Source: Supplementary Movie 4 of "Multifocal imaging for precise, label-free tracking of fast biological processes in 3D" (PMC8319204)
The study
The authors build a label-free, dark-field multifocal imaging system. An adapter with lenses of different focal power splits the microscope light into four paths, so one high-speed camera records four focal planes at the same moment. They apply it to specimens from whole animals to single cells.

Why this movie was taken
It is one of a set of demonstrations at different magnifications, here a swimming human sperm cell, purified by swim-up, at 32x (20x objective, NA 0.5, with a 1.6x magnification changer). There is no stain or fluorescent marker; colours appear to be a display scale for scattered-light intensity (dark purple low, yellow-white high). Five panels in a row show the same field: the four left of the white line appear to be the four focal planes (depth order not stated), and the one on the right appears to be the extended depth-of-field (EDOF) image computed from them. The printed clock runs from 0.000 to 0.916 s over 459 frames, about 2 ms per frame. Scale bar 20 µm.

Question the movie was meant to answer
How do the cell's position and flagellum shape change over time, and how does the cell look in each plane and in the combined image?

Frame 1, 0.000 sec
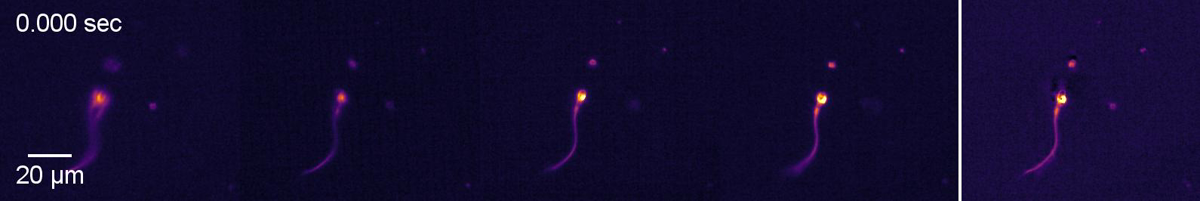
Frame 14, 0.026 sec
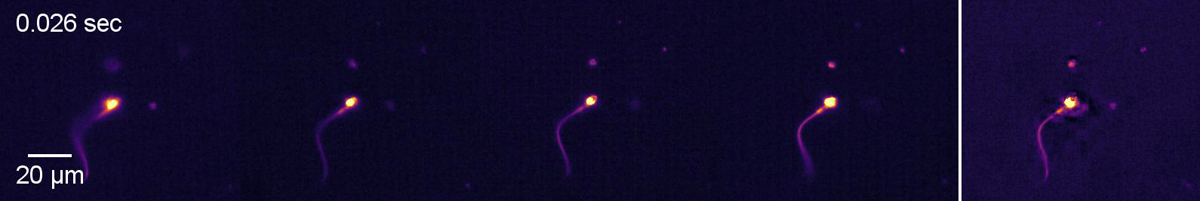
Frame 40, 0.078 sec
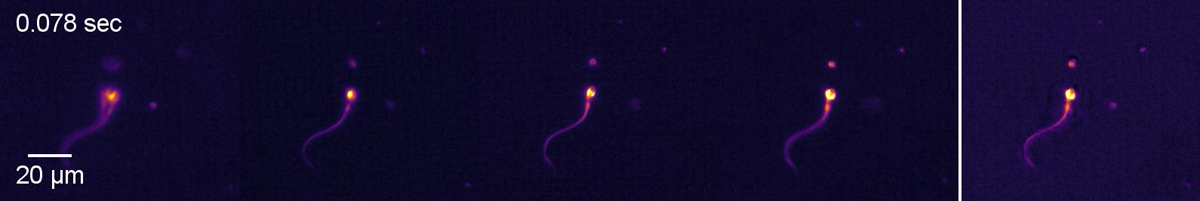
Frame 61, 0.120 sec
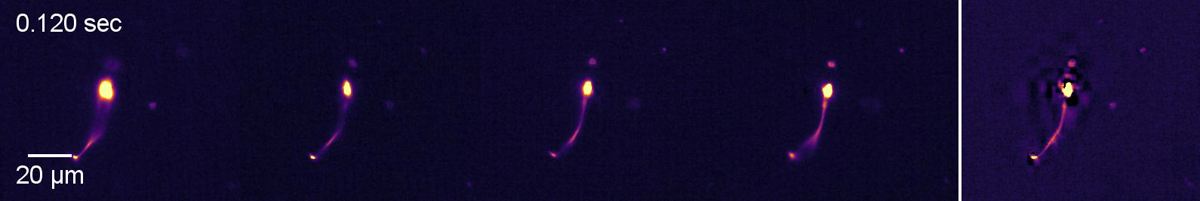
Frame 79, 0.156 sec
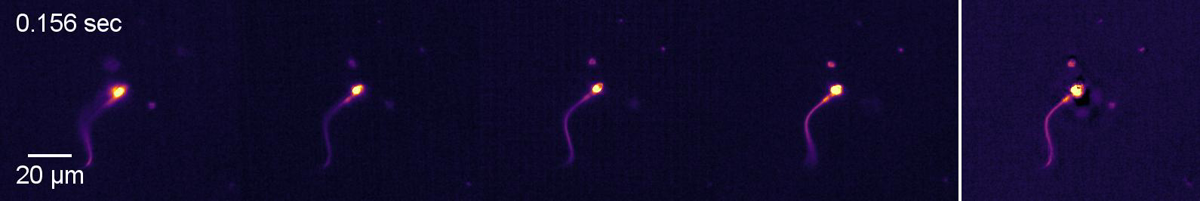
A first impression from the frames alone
The 15 Hz beat and the 7.4 Hz roll stay locked at about 2:1 with no visible drift. Frames and notes: bends pass mid-tail about every 34 ms, hooks come in same-sided pairs, and the pattern repeats about every 136 ms. The bright-tip intervals stay short-long throughout: about 60/74, 58/80, 60/70, 62/74, 58/76 and 66/80 ms. If roll and beat were independent, even a ratio a few percent off two should make the pairing drift toward simple alternation over six or seven slow cycles. Inference: either each beat turns the cell by almost exactly half a turn (chirality coupled to the beat, or an entrained roll), or this is one non-planar 7.4 Hz waveform with a strong third harmonic that looks like rolling. The background does not mention a locked ratio.

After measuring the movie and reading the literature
One sperm rolls about half-turn per beat
In this 0.9 s recording of one swimming human sperm the tail pattern fits a roll of almost exactly half a turn per beat, but roll was not measured directly in this cell, a second cell drifts slowly away from that ratio, and a true lock is not shown.

Limits first. Roll was not measured directly in this cell: that needs a calibrated 3D shape or a head-fixed angle, and neither was available. The tight ratio was held in 1 of 2 free cells measured; the second drifts. A lock is therefore not shown.

What is seen: tracing the tail in all 459 frames gives two travelling rhythms, 7.35 and 22.09 Hz, along the tail, with little at 14.7 Hz. After 68 ms the tail is close to its own mirror image (correlation -0.88) and after 136 ms it repeats (+0.88). This confirms the paired bends.

If the cell rolls while beating, the two rhythms are the difference and sum of beat and roll: beat 14.72 Hz, roll 7.37 Hz, ratio 1.997 +/- 0.005. Roll stayed within about 3 degrees of half the beat phase over 0.7 s; simulated cells only 1% off drifted by about 20 degrees.

Is it rolling? The evidence is mixed but favours it. Depth and sideways motion circulate in opposite senses at the two rhythms, as a rolling beat needs, and the head brightens twice per slow cycle. Against this, the wave phases lie between the rolling and non-rolling predictions, and beyond mid-tail they look more like a third harmonic. So a non-rolling 7.35 Hz waveform keeps about a 20% chance here. In another cell (Movie 6) the authors' drawn beat plane turns one way at about 9.1 turns per second for an 18.6 Hz beat. A tethered sperm shows a single 21.4 Hz rhythm, although its video is too slow for a full test.

Is it locked? The second cell has ratio 1.989 in Movie 5 and drifts about 28 degrees in 1.8 s; Movie 6 gives 1.980 and 73 degrees. By eye, printed traces suggest about 1.9 and 2.7 in two more cells. The paper's separate averages, roll 3.4 and beat 22.6 Hz, also speak against a general two-to-one. The mechanism is untested; a steady chiral waveform turning the cell by a near-constant angle per beat would suffice without entrainment.

Fig. 4b already plots the paired bands for another recording, without stating a ratio in the passages read. Figs 1, 2, 3 and 6 were not opened. Mouse sperm flipping in step with the beat, with the same doubling, was published in 2014 (PMC4354980), and human rolling at 7.8 +/- 2.7 turns per second is known (PMC8249298). What remains new is one human cell with a tight 0.7 s phase bound: a precise example of a known kind.

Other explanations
1) Non-rolling, non-planar 7.35 Hz waveform with strong third harmonic, about 20% for this cell. For: odd-only spectrum; distal phase-gradient ratio 2.6 is near the 3 of a steady wave. Against: opposite circulation signs; one-way plane rotation, but only in the second cell. 2) Alternating roll and counter-roll, as claimed for mouse (PMC6023239), about 5%: Movie 6 plane advances one way; not excluded directly in Movie 4. 3) True phase lock or entrainment at 2:1 (a sub-case of rolling), about 7%. For: bounded phase in Movie 4. Against: drift in Movies 5 and 6, and by-eye ratios about 1.9 (Supp. Fig. 6b) and 2.7 (6c) (my reading of printed vertices). 4) Repeated frames or display scaling: not supported for the frequencies (agreement across arc positions). Head saturation limits brightness amplitude only.

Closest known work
Nearest: PMC4354980 (opened, passages): free mouse sperm flip left-right cheek orientation in step with the beat; fitted waveform 3.1 Hz, beat 6.2 Hz, 'twice this value' because of the flip; head light peaks 6.36 Hz. Same: about half a turn per beat and head-light sign. Different: mouse, slower, 2D. What is left as new: one human cell and a phase-drift bound over 0.7 s. PMC8249298 (opened, passages): human sperm roll one way at 7.8 +/- 2.7 turns/s and 2D projection mixes in roll frequencies; no ratio in passages read. PMC6023239 (opened, passages): human example with a 0.14 s cycle called about 7 Hz; mouse alternating rolls. PMC10729817 (opened, passages): one-way human head rotation; no ratio in passages read. PMC11809349 (opened, passages): simulated sperm rotation, cusp and star traces. PMC6199306 (opened, passages): bovine head spin and beat. PMC8387022: search abstract only.

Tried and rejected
Correlation of instantaneous beat and roll rates (0.8): rejected as proof, since noise in the upper line enters both; the synthetic runs gave -0.15 to 0.42. A dip in both rates near 1.63 s in Movie 5 may be a video-timing fault. Phase gradients: ambiguous. Head-brightness frequency: not decisive, because beat and twice-roll coincide. Movie 7: only a partial control. Movie 6 curvature has many other lines (perspective), so its drift is less reliable. Tests needed but not possible here: calibrated 3D roll angle in Movie 4, longer tracks, more cells, changed viscosity.

